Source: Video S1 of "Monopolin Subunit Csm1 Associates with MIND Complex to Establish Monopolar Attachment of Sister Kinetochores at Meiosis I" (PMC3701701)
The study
In meiosis I, sister kinetochores attach to microtubules from the same spindle pole, which depends on the monopolin complex (Csm1, Lrs4, Mam1, Hrr25). The authors ask which kinetochore proteins matter for where monopolin goes, including the kinetochore protein Dsn1.

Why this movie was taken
It is the live-cell control, to check that findings from fixed cells were not caused by fixation. Diploid Saccharomyces cerevisiae express full-length Dsn1; a companion movie shows cells with Dsn1 lacking its first 110 residues. Mam1-GFP (green) reports monopolin; Mtw1-RFP (red) marks kinetochores; overlap looks yellow. CDC20 is under the mitosis-specific CLB2 promoter, to arrest cells in metaphase I. Single panel, many cells, 30°C, 8 z-planes 0.5 µm apart. Filming began after 6 h in sporulation medium, stated as every 10 min for 2 h; the file has only 9 frames (about 8 distinct) and no clock, so exact frame times are unsure. Scale bar 15 µm.

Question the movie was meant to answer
Where is Mam1-GFP relative to the kinetochores in living cells, and does this change over time?

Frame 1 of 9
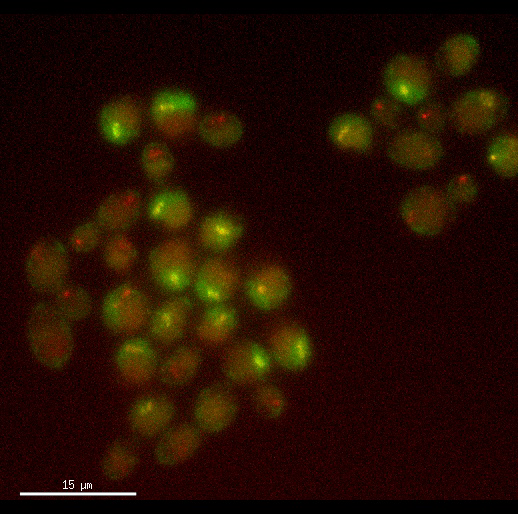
These diploid yeast are in meiosis I, when each pair of sister kinetochores must act as one unit and attach to microtubules from the same pole, so that homologs rather than sisters separate. Mtw1-RFP marks the kinetochores; Mtw1 and Dsn1 belong to the same kinetochore complex, MIND. From other work, Mam1 is made as cells leave prophase I and joins Csm1, Lrs4 and Hrr25 at kinetochores, where monopolin is thought to clamp sisters together through Dsn1. Without meiotic Cdc20, the APC/C cannot trigger securin destruction, so homologs should stay joined on a metaphase I spindle. The movie asks whether Mam1 sits at kinetochores in living cells with full-length Dsn1, and whether it stays there.

The population is already mixed. Many larger cells have switched on Mam1, which concentrates over Mtw1 in a compact spot, short bar or close pair of foci, as expected for kinetochores gathered on a short spindle. A weaker Mam1 pool fills the surrounding part of the cell, probably unbound protein kept out of the vacuole. Other cells, often smaller, have Mtw1 clusters but no clear Mam1; they are probably still in prophase I or never entered meiosis. At this resolution, overlap shows proximity, not binding.

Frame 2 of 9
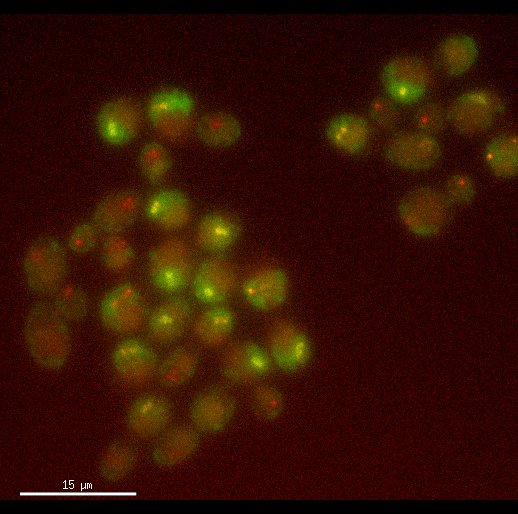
Monopolin stays with the kinetochores across this interval. In most Mam1-positive cells Mam1 remains concentrated over Mtw1, while the Mtw1 bars or paired foci stay short and only shift or turn slightly. In one central cell a slanted bar becomes two neighbouring foci, both still overlapping Mam1. This fits homologs held under tension on short bipolar spindles that swivel in the nucleus, as expected without Cdc20.

Not every cell follows this pattern. In one cell at the edge of the main cluster, the Mtw1 focus moves from the interior to the periphery and carries its Mam1 peak with it, leaving a faint Mtw1 streak about 2 µm further in. At the image border, a cell with a peripheral focus rich in Mam1 now shows a second Mtw1 focus, also with some Mam1, about 3.8 µm away. Both could be kinetochores separating, perhaps in cells escaping the arrest, though spindle movement could explain the first, and the border cell is only partly in view. A third cell keeps two Mtw1 foci about 2.5 µm apart with mostly diffuse Mam1, so kinetochores can lack obvious Mam1 enrichment even when the cell contains the protein. Cells without clear Mam1 have not visibly switched it on.

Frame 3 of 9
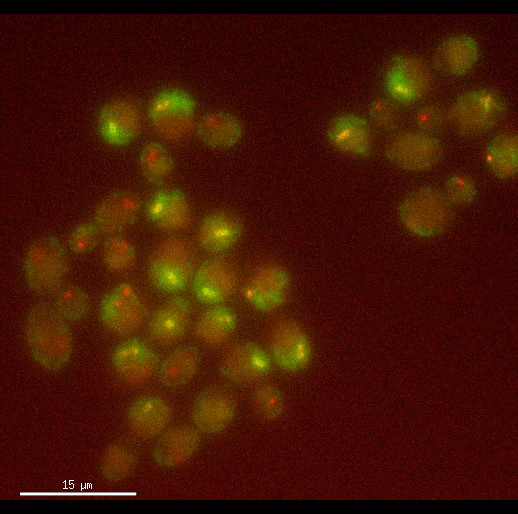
Monopolin holds its place on most kinetochore clusters: in most Mam1-positive cells, Mam1 still peaks over short Mtw1 bars or paired foci, with no general rise or loss. In the separate group of cells, one pair of foci now forms a slanted bar and a neighbour's compact focus has lengthened into one, both with Mam1 along them. Short spindles swivelling within the nucleus probably explain this. Another cell there shows a clearer Mam1-Mtw1 overlap, either from new recruitment or from kinetochores moving into better focus.

The exceptions are changing slowly. The cell with separated Mtw1 foci and diffuse Mam1 has drawn them closer, from about 2.5 to about 1.8 µm, which argues against anaphase. In the cell at the cluster's edge, Mtw1 stays at the periphery and its Mam1 peak is still present but weaker, while a brighter Mam1 pool lies beside it. The border cell's peripheral focus also keeps its Mam1, somewhat reduced, and its second focus is no longer in view, so it has probably moved beyond the border. Mam1-negative cells still show no clear induction.

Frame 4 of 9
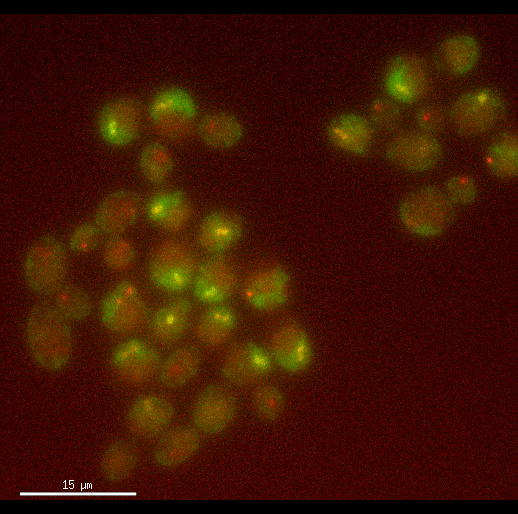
Monopolin disappears from the kinetochores of two exceptional cells, while most cells keep it in what looks like a stable metaphase I arrest. The peripheral Mtw1 foci of the main cluster's edge cell and of the border cell keep their Mtw1 signal but no longer have a distinct Mam1 peak; Mam1 persists elsewhere in both cells. Mam1 has therefore probably left those kinetochores, and neither bleaching nor a field-wide focus change would take it from these two alone. Mam1 release as cells escape into anaphase I is one explanation; damaged or detached kinetochores are others.

Several Mam1-positive clusters now resolve into two close Mtw1 foci, each with Mam1 over it. This is clearest in a cell in the lower part of the main cluster and in the leftmost of the top three cells. In the separate group, a slanted bar has instead shortened to one focus, still overlapping Mam1. Because clusters change in both directions and foci stay about 1 µm apart or less, the spindles are probably turning and kinetochores shifting under tension; anaphase would drive lasting separation. The cell with wider-spaced foci keeps them about 2 µm apart with Mam1 diffuse, so it too is not elongating its spindle. The weaker Mtw1 in some Mam1-negative cells could be focus or bleaching.

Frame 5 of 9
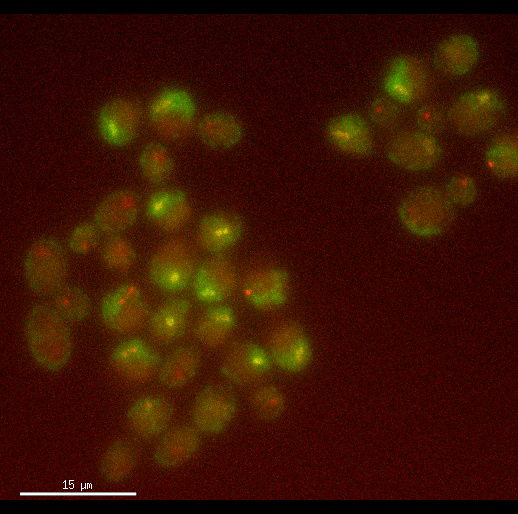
Monopolin stays with the kinetochores as the arrested spindles keep turning. In the lower main cluster, the cell whose Mtw1 had resolved into two foci now shows a short, less divided bar, and two neighbours have gone from elongated to more compact signals; Mam1 still peaks over Mtw1 in all three. Anaphase would not bring foci back together, so this reversal strengthens the case for kinetochores shifting, or for short spindles tilting toward the viewing axis. It also shows that Mam1 keeps its place through these rearrangements, though stable enrichment could still hide exchange of individual molecules.

An oval cell in the separate group now gathers Mam1 into a faint patch over its weak Mtw1 cluster, clearer than in the previous two frames. It may be loading monopolin late, or its kinetochores may have come into better focus.

The cell with wider-spaced foci holds them about 2 µm apart without matching Mam1. The peripheral Mtw1 foci in the edge and border cells have not regained Mam1, so its loss there was not a momentary dip. The presence of Mam1 in a cell is therefore not enough to ensure its kinetochore enrichment, but the movie does not show whether these cells differ in meiotic stage or health.

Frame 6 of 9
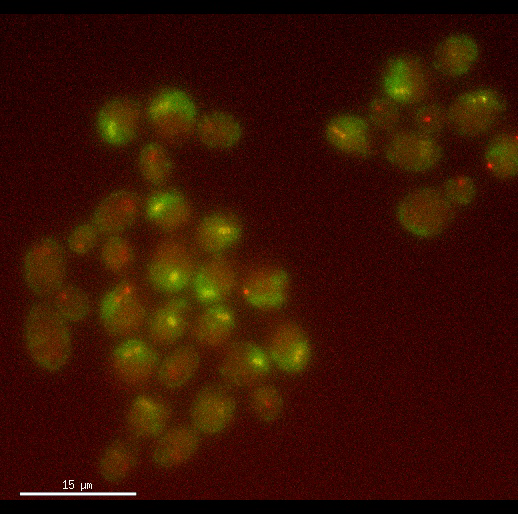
Monopolin stays on the kinetochores while the clusters keep changing shape. In the lower main cluster, two compact signals have lengthened into short bars, and in the separate group a blurred cluster now resolves into two close foci. Mam1 remains over Mtw1 in all three, as expected for short metaphase I spindles tilting or kinetochores shifting under tension. The bar at the near side of that group looks richer in Mtw1 relative to Mam1, but one frame cannot separate partial Mam1 loss from a focus change.

The cell with wider-spaced foci still has them just under 2 µm apart without matching Mam1, so its spindle is not elongating. In the border cell, the second Mtw1 focus glimpsed in frame 2 is back in view as the field drifts. It is now about 5 µm from the first, up from about 3.8 µm, and neither focus carries a Mam1 peak. If both belong to this cell, its kinetochores have moved apart as Mam1 left them, as might follow escape from the arrest into anaphase I. The second could still lie in a neighbour outside the field.

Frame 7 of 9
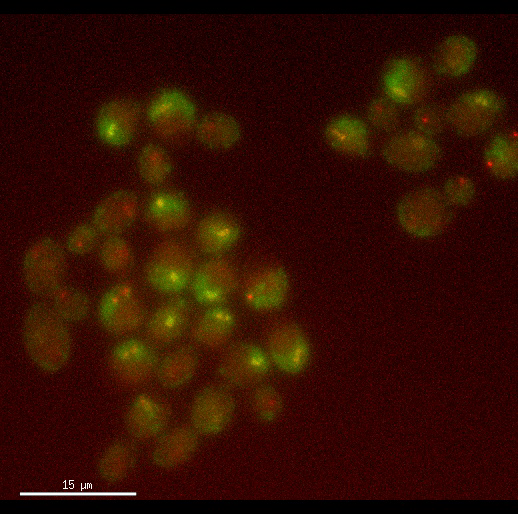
Monopolin still holds on the kinetochores of the arrested cells. In the upper main cluster, a slanted Mtw1 bar has shortened to one compact focus. Lower down, a bar now resolves into two foci, while the paired foci on the far side of the separate group have merged into a less distinct cluster. Mam1 peaks over Mtw1 in all three, so these opposite changes again fit spindles tilting or kinetochores shifting. The near-side bar, which looked poor in Mam1 last frame, overlaps it clearly again, so that was probably focus rather than loss.

The cell with wider-spaced foci keeps them just under 2 µm apart. The two Mam1-poor foci at the image border also persist, still nearly 5 µm apart. If they share a cell, its kinetochores have separated and are not moving further, as might follow escape from arrest. In the cluster's edge cell, Mtw1 shifts slightly inward beside the diffuse Mam1 pool without gaining a matching Mam1 focus, so proximity to the pool does not ensure enrichment.

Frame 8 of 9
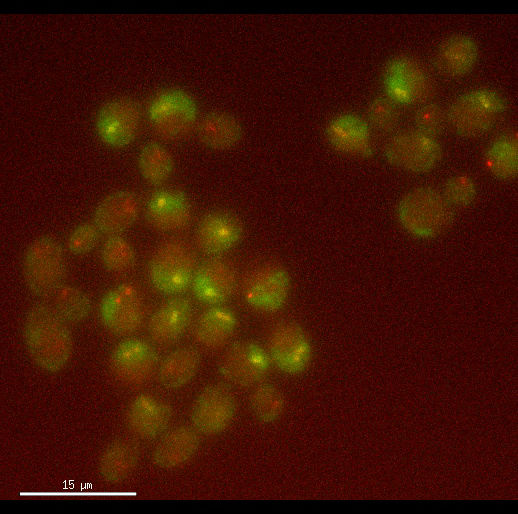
Monopolin remains enriched on the kinetochores late in the series, with no population-wide loss and no lasting separation of paired foci. In the upper main cluster, a slanted Mtw1 bar has drawn into one compact focus. Lower down, one compact cluster has lengthened and a neighbour's two foci now look like a continuous bar. Mam1 peaks over Mtw1 in all three, so the arrested spindles are probably still tilting while their kinetochores keep monopolin.

The cell with wider-spaced foci holds them just under 2 µm apart, still beside its diffuse Mam1 rather than under it, and the edge cell's Mtw1 focus also remains Mam1-poor. These exceptions look like stable states rather than brief exchanges. At the image border, one Mam1-poor focus persists, but its partner is now cut off by a slight drift of the field, so its fading is not evidence of kinetochore change. Several small cells keep Mtw1 foci without visibly switching on Mam1.

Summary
In meiosis I, monopolin is thought to clamp sister kinetochores so that they attach to one pole together. Without meiotic Cdc20, cells should hold on a short metaphase I spindle. Filming began 6 h after transfer to sporulation medium. All nine frames in the file are distinct; at the stated 10-min interval they span about 80 min, but the exact times are unsure.

From frame 1, many cells had Mam1 concentrated over Mtw1, with a weaker pool around it. Most kept this pattern to the end, although in a few the enrichment over the pool eased. Their Mtw1 clusters changed between spots, bars and close pairs in both directions, as expected if arrested spindles tilt and kinetochores shift under tension.

A minority differed. One cell held Mam1-poor foci that narrowed from about 2.5 µm apart to under 2 µm. In the edge and image-border cells, peripheral Mtw1 foci carried Mam1 through frame 3 and lacked a distinct peak from frame 4 on, while Mtw1 stayed. Small cells kept Mtw1 foci without clear Mam1. One oval cell in the separate group gradually gained a faint Mam1 patch over Mtw1.

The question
In most living Mam1-positive cells with full-length Dsn1, Mam1-GFP is concentrated at the kinetochore clusters and stays there, with a weaker diffuse pool. Frame 1 already shows this, and frames 3, 5, 6 and 8 show it persisting as clusters change shape. A minority have Mam1-poor kinetochores, including two cells that lose their Mam1 peak between frames 3 and 4.

The movie answers clearly for location, but only partly for change over time: frames are few, initial loading in most cells preceded filming, and molecular exchange is invisible. Overlap shows proximity, not binding. Dsn1's role requires the companion movie; this one provides the full-length baseline.

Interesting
1. Kinetochores may shed Mam1 after they begin to separate. The edge cell's Mtw1 focus reaches the periphery with its Mam1 in frame 2 and loses it by frame 4. The border cell's focus is peripheral and Mam1-rich from frame 1; a second focus is about 3.8 µm away in frame 2, Mam1 is gone by frame 4, and the pair is about 5 µm apart by frame 6. Other work describes Mam1 expression from pachytene to metaphase I [PMC6806570], so escape into anaphase I fits; detached kinetochores or dying cells are alternatives. Confidence: high for the Mam1 loss, moderate for the border pair sharing one cell, low for the cause. Test: image securin, a spindle-pole marker and viability.

2. Some cells may load Mam1 late. The oval cell has a weak Mtw1 cluster and no clear Mam1 patch in frame 1, a faint one in frame 2, and a more consistent one from frame 5 to frame 8. This could be asynchronous prophase exit, or focus. Confidence: low to moderate. Test: synchronise with inducible NDT80 and film at shorter intervals.

3. The non-kinetochore Mam1 pool fills one side of many cells. It may be nuclear, or cytoplasmic and excluded by the vacuole, and might supply kinetochores. Confidence: high for the asymmetry, low for its identity. Test: nuclear and vacuolar markers, plus FRAP.

